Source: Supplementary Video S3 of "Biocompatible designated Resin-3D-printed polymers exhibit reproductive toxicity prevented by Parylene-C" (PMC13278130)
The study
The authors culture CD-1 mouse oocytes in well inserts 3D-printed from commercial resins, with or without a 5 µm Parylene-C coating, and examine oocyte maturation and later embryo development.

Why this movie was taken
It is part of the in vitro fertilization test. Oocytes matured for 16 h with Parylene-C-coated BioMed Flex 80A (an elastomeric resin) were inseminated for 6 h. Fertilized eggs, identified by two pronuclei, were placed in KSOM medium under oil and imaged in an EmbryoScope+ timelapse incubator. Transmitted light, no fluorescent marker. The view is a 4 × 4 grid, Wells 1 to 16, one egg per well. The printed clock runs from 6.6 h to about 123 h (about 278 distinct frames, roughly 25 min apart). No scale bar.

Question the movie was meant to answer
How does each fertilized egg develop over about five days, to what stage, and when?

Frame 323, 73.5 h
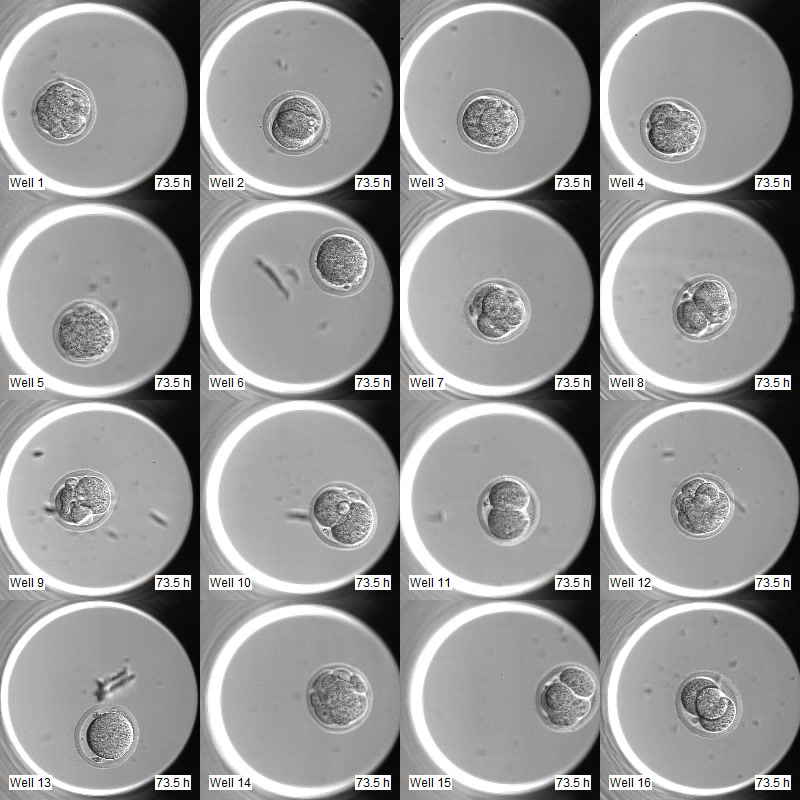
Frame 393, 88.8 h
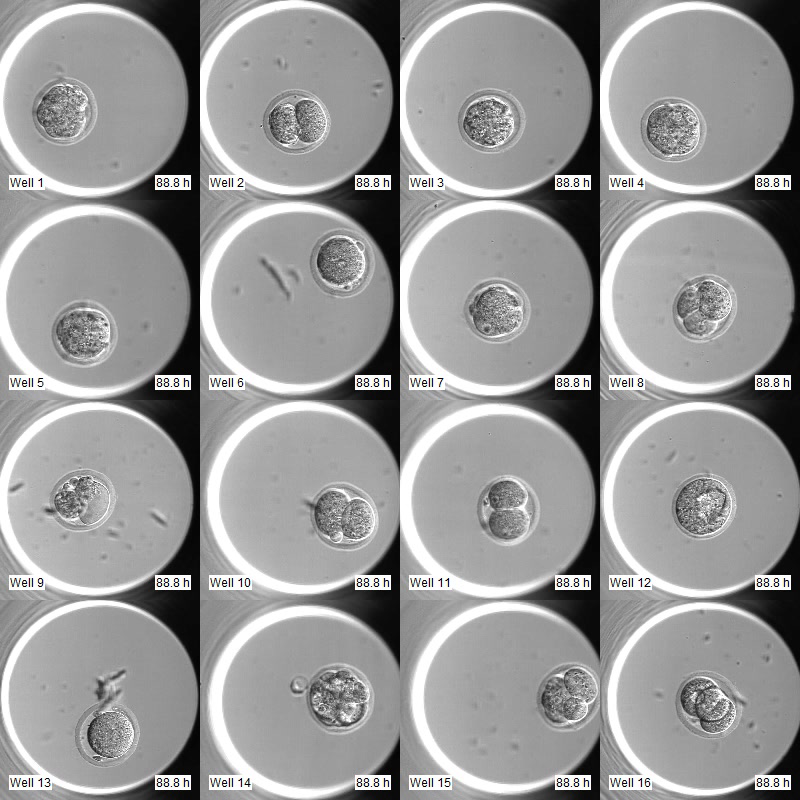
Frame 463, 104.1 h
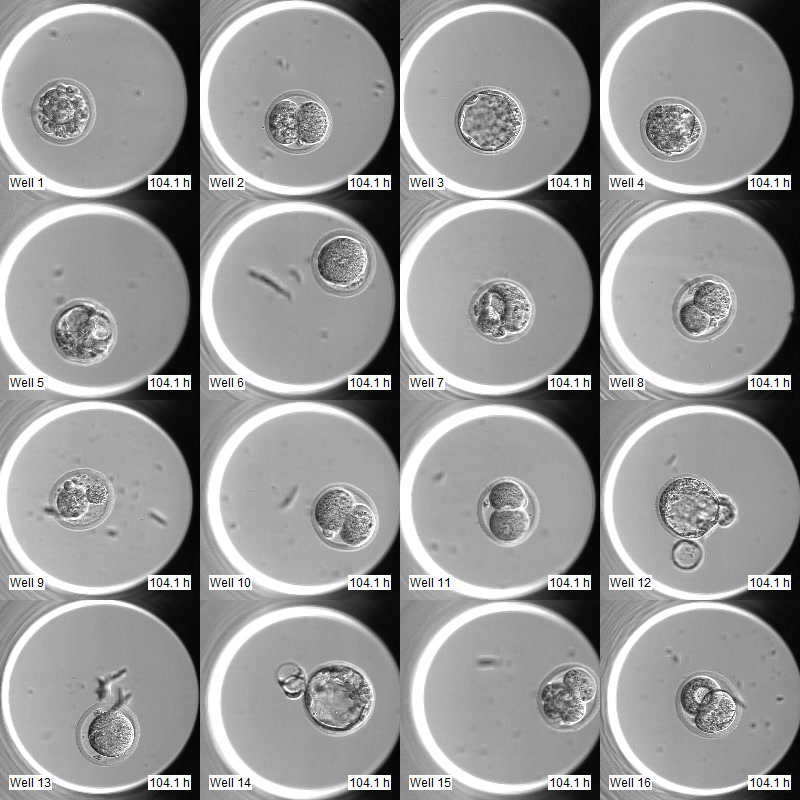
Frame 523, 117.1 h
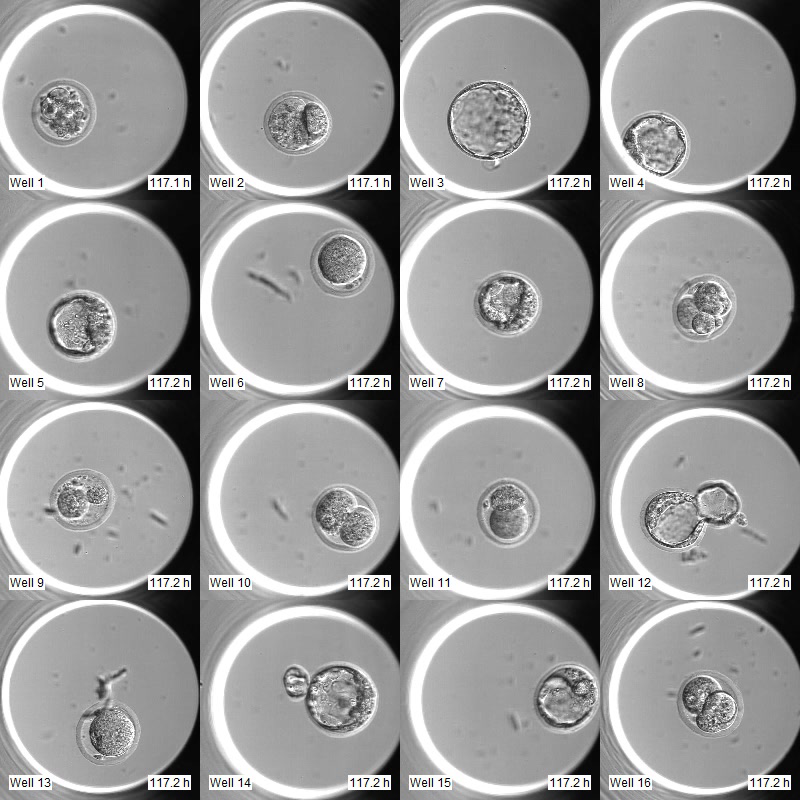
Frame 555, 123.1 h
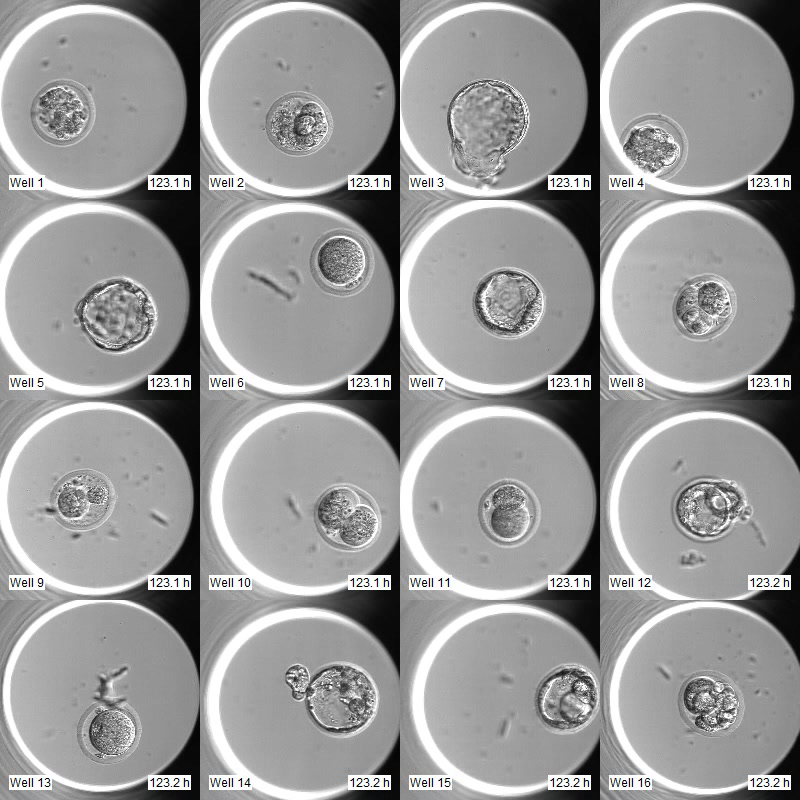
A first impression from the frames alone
A clear round compartment appears inside an arrested blastomere as neighbours cavitate. Seen: from about 86 to 89 h a clear, sharply ringed space is visible inside one large Well 16 blastomere. It stays in place through about 106.7 h and becomes less distinct before the embryo fragments at about 119 to 123 h. The notes do not describe it. It appears when Well 12 starts its cavity (about 88.8 h) and Well 14 is already pumping. Established knowledge: division-blocked mouse embryos can accumulate fluid in cytoplasmic vacuoles at about the normal blastocyst time, which suggests that fluid transport follows a timer partly independent of cell number. Inference: Well 16 may be doing this spontaneously. A swollen nucleus or degenerative vacuole is the main alternative.

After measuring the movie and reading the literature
Stalled mouse embryo cell grows a fluid vacuole
In 3 of 16 stalled mouse embryos a clear round bubble grew inside a cell that had not gone on dividing; similar bubbles are already known from mouse embryos whose divisions are blocked.

No stain or pump test exists in these movies, so the cause is untested; and the one timing test that could be run went against the proposed timer in Video S2.

Mouse embryos begin pumping fluid to form a blastocoel on about the fourth day. The first reader saw a clear ringed space in a stalled Well 16 blastomere and asked whether fluid transport runs on a timer without cell division.

The structure is real. Well 16 has three cells: one 2-cell-stage blastomere divided, the other did not. In the undivided cell a bright point appears at about 80.5 h, some 5 h earlier than reported, and inflates. Contrast passes a 5-SD threshold at 81.1 h; diameter goes from 5 px to 13 px at 86 h and 19 px at 98-102 h, then falls to 14-15 px. Of twelve comparison windows in arrested embryos, nine never exceed the same level; Video S2 Well 1 does so for longer than Well 16, and two coarsely vacuolated cells do so briefly.

It is most probably a vacuole. It grows from a point, lacks a nucleolus and refracts like young blastocoels. In Video S2 Well 1 one blastomere shows two such compartments beside a nucleus with a nucleolus; applying that to Well 16 is inference. Well 16's own nucleus was not found, and a pocket between cells is not excluded after 90 h. Across both movies discrete vacuoles occur in 3 of 16 arrested embryos, by eye: 1 of 9 here, 2 of 7 in plain wells. Coated resin is therefore not needed. Video S1 had no arrested embryos.

The timer is weakly supported. Here siblings cavitate from 75.5 to about 108 h, so 80.7 h falls inside but leads five of seven by about 18 h or more. In Video S2 vacuoles are visible from 62-63 h (Well 11) and 68-70 h (Well 1), before all nine cavitating siblings, which start from 84.8 h. Thirteen of 16 arrested embryos show none. A stress vacuole fits better.

The source paper counts stages and intervals; in the passages and Supplementary Figures 1-3 examined, vacuoles are mentioned only for abnormal oocytes. Main Figure 5 could not be opened. Schliffka 2021 showed that single-celled mouse embryos, mutant or fused wild type, inflate vacuoles bearing ATP1A1 and AQP3, and concluded that fluid accumulation is cell-autonomous. Human vacuoles on days 3-4 are also described. What remains is a spontaneous, unlabelled, minority case. Staining arrested embryos for DNA and ATP1A1 would test it.

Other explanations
1. Degenerative or stress vacuole unrelated to blastocoel transport (still a vacuole): about 65%. For: scattered onsets, earlier than any cavitation in Video S2; coarse vacuolation precedes lysis in Video S2 Well 4; Well 16 fragments at about 121-123 h. Against: the host cell keeps its outline for about 40 h and the vacuole grows and shrinks in an orderly way. No direct test.

2. Cell-autonomous blastocoel-type fluid pumping: about 18%. For: PMC8096435 shows it in single-celled mouse embryos. Against: timing in Video S2 and the 3-of-16 count; no pump test.

3. Swollen or re-forming nucleus after failed mitosis: about 7%. For: the earlier nucleus becomes indistinct at about frame 230 and the cell does not divide. Against: the compartment appears about 27 h later from a point, has no nucleolus, reaches roughly 31 µm, and similar compartments sit beside a nucleus in Video S2 Well 1.

4. Intercellular pocket seen in projection: about 7%. For: from about 90 h it overlaps the neighbour and its centre moves about 10 px toward it. Against: at frames 356-386 it lies wholly inside one blastomere's outline.

5. Imaging artefact: under 2% (lasts over 100 frames; nine comparison windows stay flat).

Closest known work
PMC8096435 (Schliffka et al. 2021, eLife; opened by passages) is nearest. Same: in mouse embryos whose cleavages all fail, cells inflate large fluid-filled cytoplasmic vacuoles at about blastocyst time; also in wild-type embryos fused into one cell; vacuole membranes carry ATP1A1 and AQP3. It concludes that fluid accumulation is cell-autonomous and that development carries on independently of cleavage, which is the first reader's hypothesis. Differs: induced by mutation or fusion, single-celled, tens of vacuoles. Left as new: only that it occurs without manipulation, as one or a few vacuoles, in 3 of 16 arrested embryos, and before sibling cavitation in two of them.

PMC9627164 (opened by passages): time-lapse study of vacuoles in human embryos on days 3-4; cites Ebner 2005 that later vacuoles harm blastocyst formation more. Differs: human, no single-blastomere growth curve in the passages read.

PMC6912163 (Dev Cell 2019; opened by passages): cytoplasmic vesicles contribute fluid at mouse lumen onset and their release persists under ouabain. Differs: normal multicellular embryos, vesicles secreted. So ouabain alone would not settle the vacuole's origin.

PMC12800424 (opened by search for vacuole, cavity and blastocoel terms; no match).

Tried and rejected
The blastocyst-timer alignment was tested against all 7 cavitating siblings here and all 9 in Video S2; it holds only as falling inside the range for Well 16 and fails in Video S2. Off-centre first crops were redone. Detector onsets in Video S2 (69.9, 71.6, 70.8 h) are later than the visible onset for Well 1 upper left and Well 11, whose baselines or search windows were contaminated. Well 16 diameters at 89-97 h and after 112 h were discarded. Coarse vacuolation also crosses the detector briefly (Video S2 Well 4, Well 2 left), so the detector alone does not identify a single ring. Cavitation onset in Video S2 Well 16 is unclear (frames 408-444). Searches for classical cytochalasin work found no primary papers in PMC.

